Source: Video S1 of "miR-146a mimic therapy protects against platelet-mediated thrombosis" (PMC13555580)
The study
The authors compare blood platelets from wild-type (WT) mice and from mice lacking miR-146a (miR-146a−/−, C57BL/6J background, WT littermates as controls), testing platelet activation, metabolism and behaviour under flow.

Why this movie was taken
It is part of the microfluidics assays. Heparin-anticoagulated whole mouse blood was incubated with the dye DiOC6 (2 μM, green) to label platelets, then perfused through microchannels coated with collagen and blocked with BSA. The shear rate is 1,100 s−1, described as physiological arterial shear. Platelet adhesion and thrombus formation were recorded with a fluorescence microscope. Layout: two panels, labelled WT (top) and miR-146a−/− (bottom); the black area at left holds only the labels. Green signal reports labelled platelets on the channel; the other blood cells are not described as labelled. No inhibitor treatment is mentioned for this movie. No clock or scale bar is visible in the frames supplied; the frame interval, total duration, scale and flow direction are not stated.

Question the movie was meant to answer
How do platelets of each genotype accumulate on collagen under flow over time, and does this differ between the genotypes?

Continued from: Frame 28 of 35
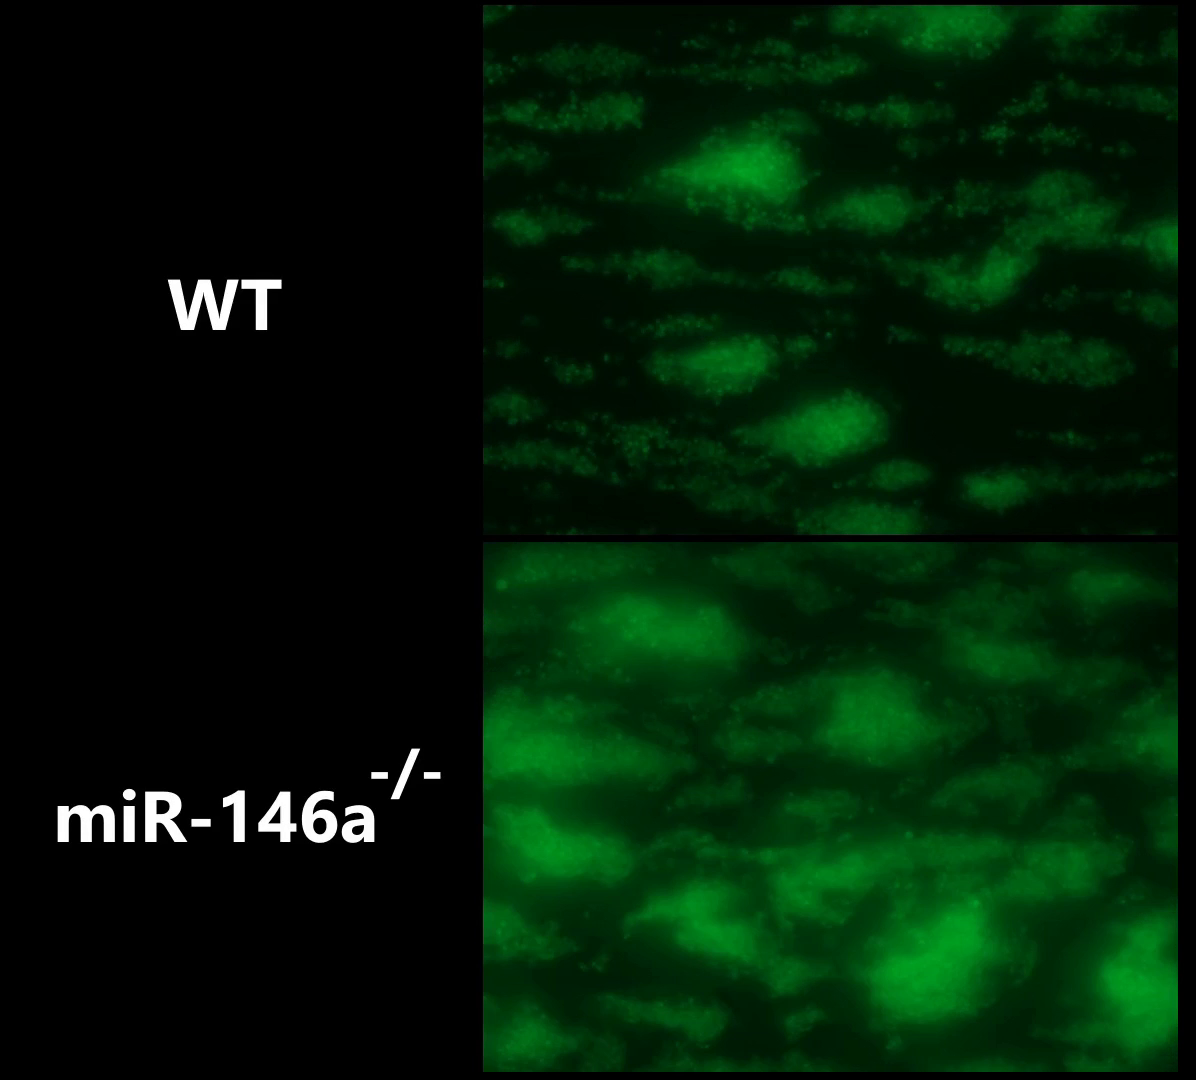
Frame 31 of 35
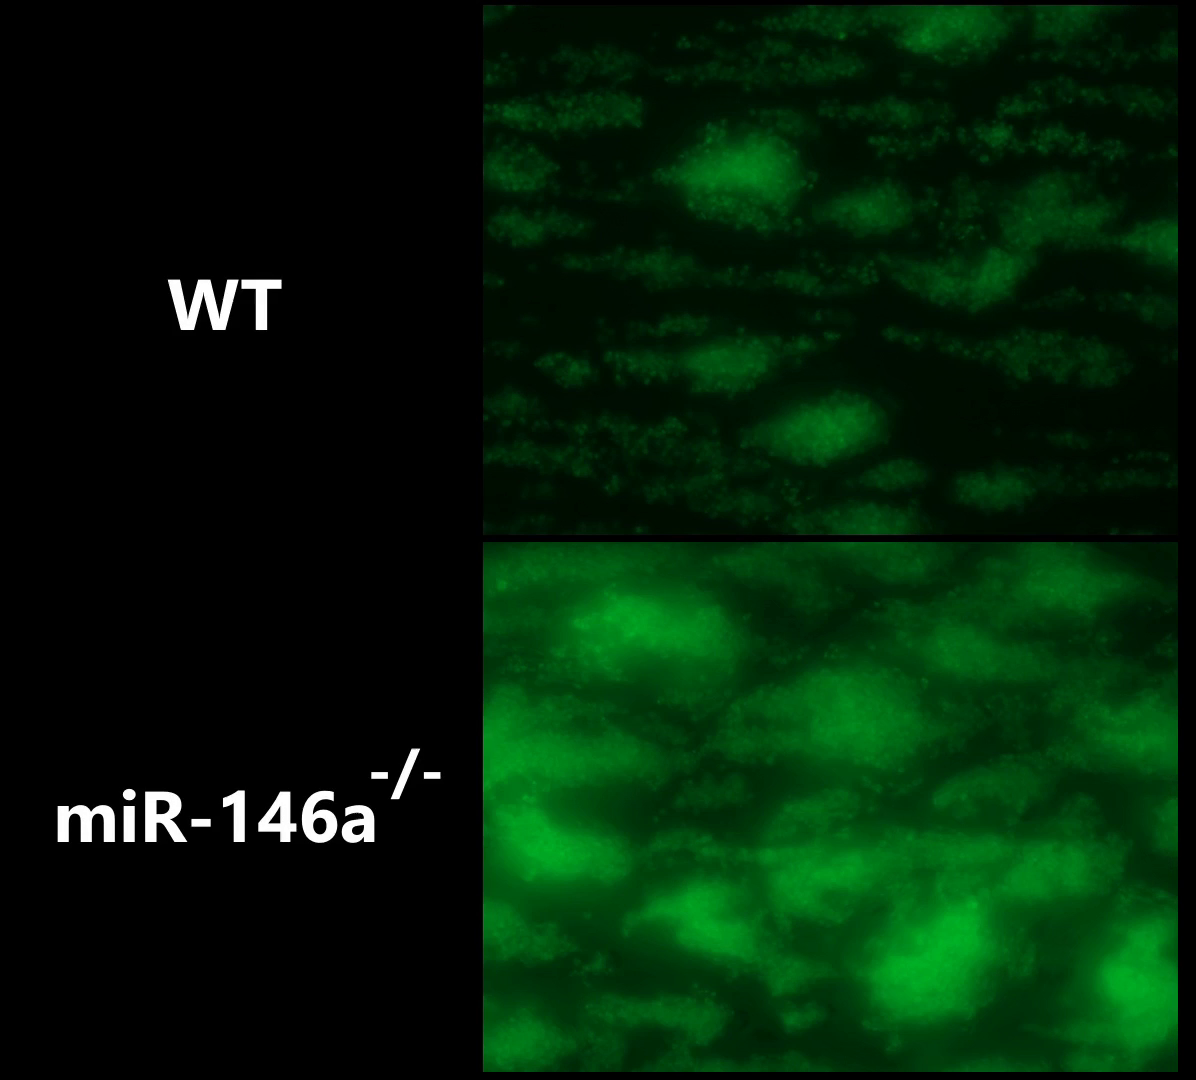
The miR-146a−/− platelets are still building outward from established thrombi, while WT platelets keep arriving as singles and sparse strings as the thick WT aggregates fade. The large rounded mutant thrombus has widened toward the loose deposits beside it, narrowing the gap between them, and a small cluster next to the mid-sized band has enlarged almost to touching it. Continued αIIbβ3-dependent capture probably drives this joining. The two brightest masses keep their footprints, so their brightening may reflect added height. However, the gaps brightened too, so out-of-focus light or a panel-wide intensity change exaggerates the gain.

In WT, the largest aggregate keeps its loose fringe as a band of individually visible platelets around a dimmer core, and its hazy tapered tip has faded, so it looks rounder. Another bright aggregate has gained a sparse tail, while its core dims only about as much as other thick WT aggregates, giving no clear sign of core loss. One small patch has clearly filled in, and platelet strings have extended over open collagen. WT coverage stays near 40% while thick regions lose about a fifth of their signal. Thin deposits look sharper, so a focal plane nearer the collagen, bleaching or loss of upper platelets could all contribute.

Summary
Collagen captures flowing platelets, and held platelets recruit others. In other flow systems, von Willebrand factor–GPIb tethering, GPVI signalling, ADP, thromboxane and αIIbβ3 drive this; none is measured here. No time scale is given, and the 35 frames hold only ten different images, with none after frame 31. At frame 1, WT platelets hold a few sites and miR-146a−/− platelets many dim ones. WT platelets then seed the collagen in one burst by frame 3, and by frames 10–14 both genotypes have built aggregates elongated along the probable flow axis. WT aggregates are brighter, while mutant growth concentrates in a few large masses. From frames 17–24, WT thrombi enlarge, join and fill in, while mutant platelets extend mid-sized deposits and absorb neighbours. By frames 28–31, mutant thrombi have become broad, hazy masses with few clear gaps. WT platelets still arrive, mainly as thin strings and a loose fringe, while thick WT aggregates dim. WT coverage therefore flattens late rather than early, and mutant build-up continues.

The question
The movie answers this partly. Both genotypes accumulate platelets throughout, with different courses. WT coverage rises from about 23% at frame 10 to 36% at frame 24 and 40% at frame 31, slowing at the end; its mean signal peaks near frame 24 and then falls about 11%. miR-146a−/− platelets cover more collagen from the start (about 30% at frame 10 and 43% at frame 17), but their mean signal exceeds WT only from frame 21. Haze prevents a reliable mutant coverage after that. Merging and lengthening support continued late mutant growth better than brightness, because the gaps brighten too. One field per genotype, with no clock and uncertain matching of start time, dye loading, focus and exposure, cannot establish the size of the difference or that miR-146a loss causes it.

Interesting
1. *Late signal moves oppositely.* Between frames 24 and 31, thick WT regions lose about a quarter of their signal while thin ones gain, and mutant aggregates brighten. A focal plane nearer the collagen, bleaching or platelet loss could dim WT cores; DiOC6 accumulation also depends on membrane potential, so metabolic state could contribute. Confidence in any cause is low. Pair a potential-independent platelet antibody with TMRM, using confocal volumes.

2. *WT thrombi gain loose margins.* From frame 24, a row of discrete platelets forms beside the largest WT aggregate and widens into a fringe that stays distinct from its core. This could be a weakly activated shell around a tightly packed core, as described in mouse thrombi in vivo (PMC8745592). The pattern is clear, its meaning moderately uncertain. Stain P-selectin, block P2Y12, and track platelet residence times.

3. *Growth is directional.* Through frame 24, area added beside existing deposits favours the same end of the flow axis in both genotypes, by about 1.6 to 3 times, while the opposite end of the largest WT aggregate stays fixed. The asymmetry is clear; whether it marks an upstream face or a sheltered tail is unknown. Record the flow direction, reverse it, and map where newly labelled platelets land.

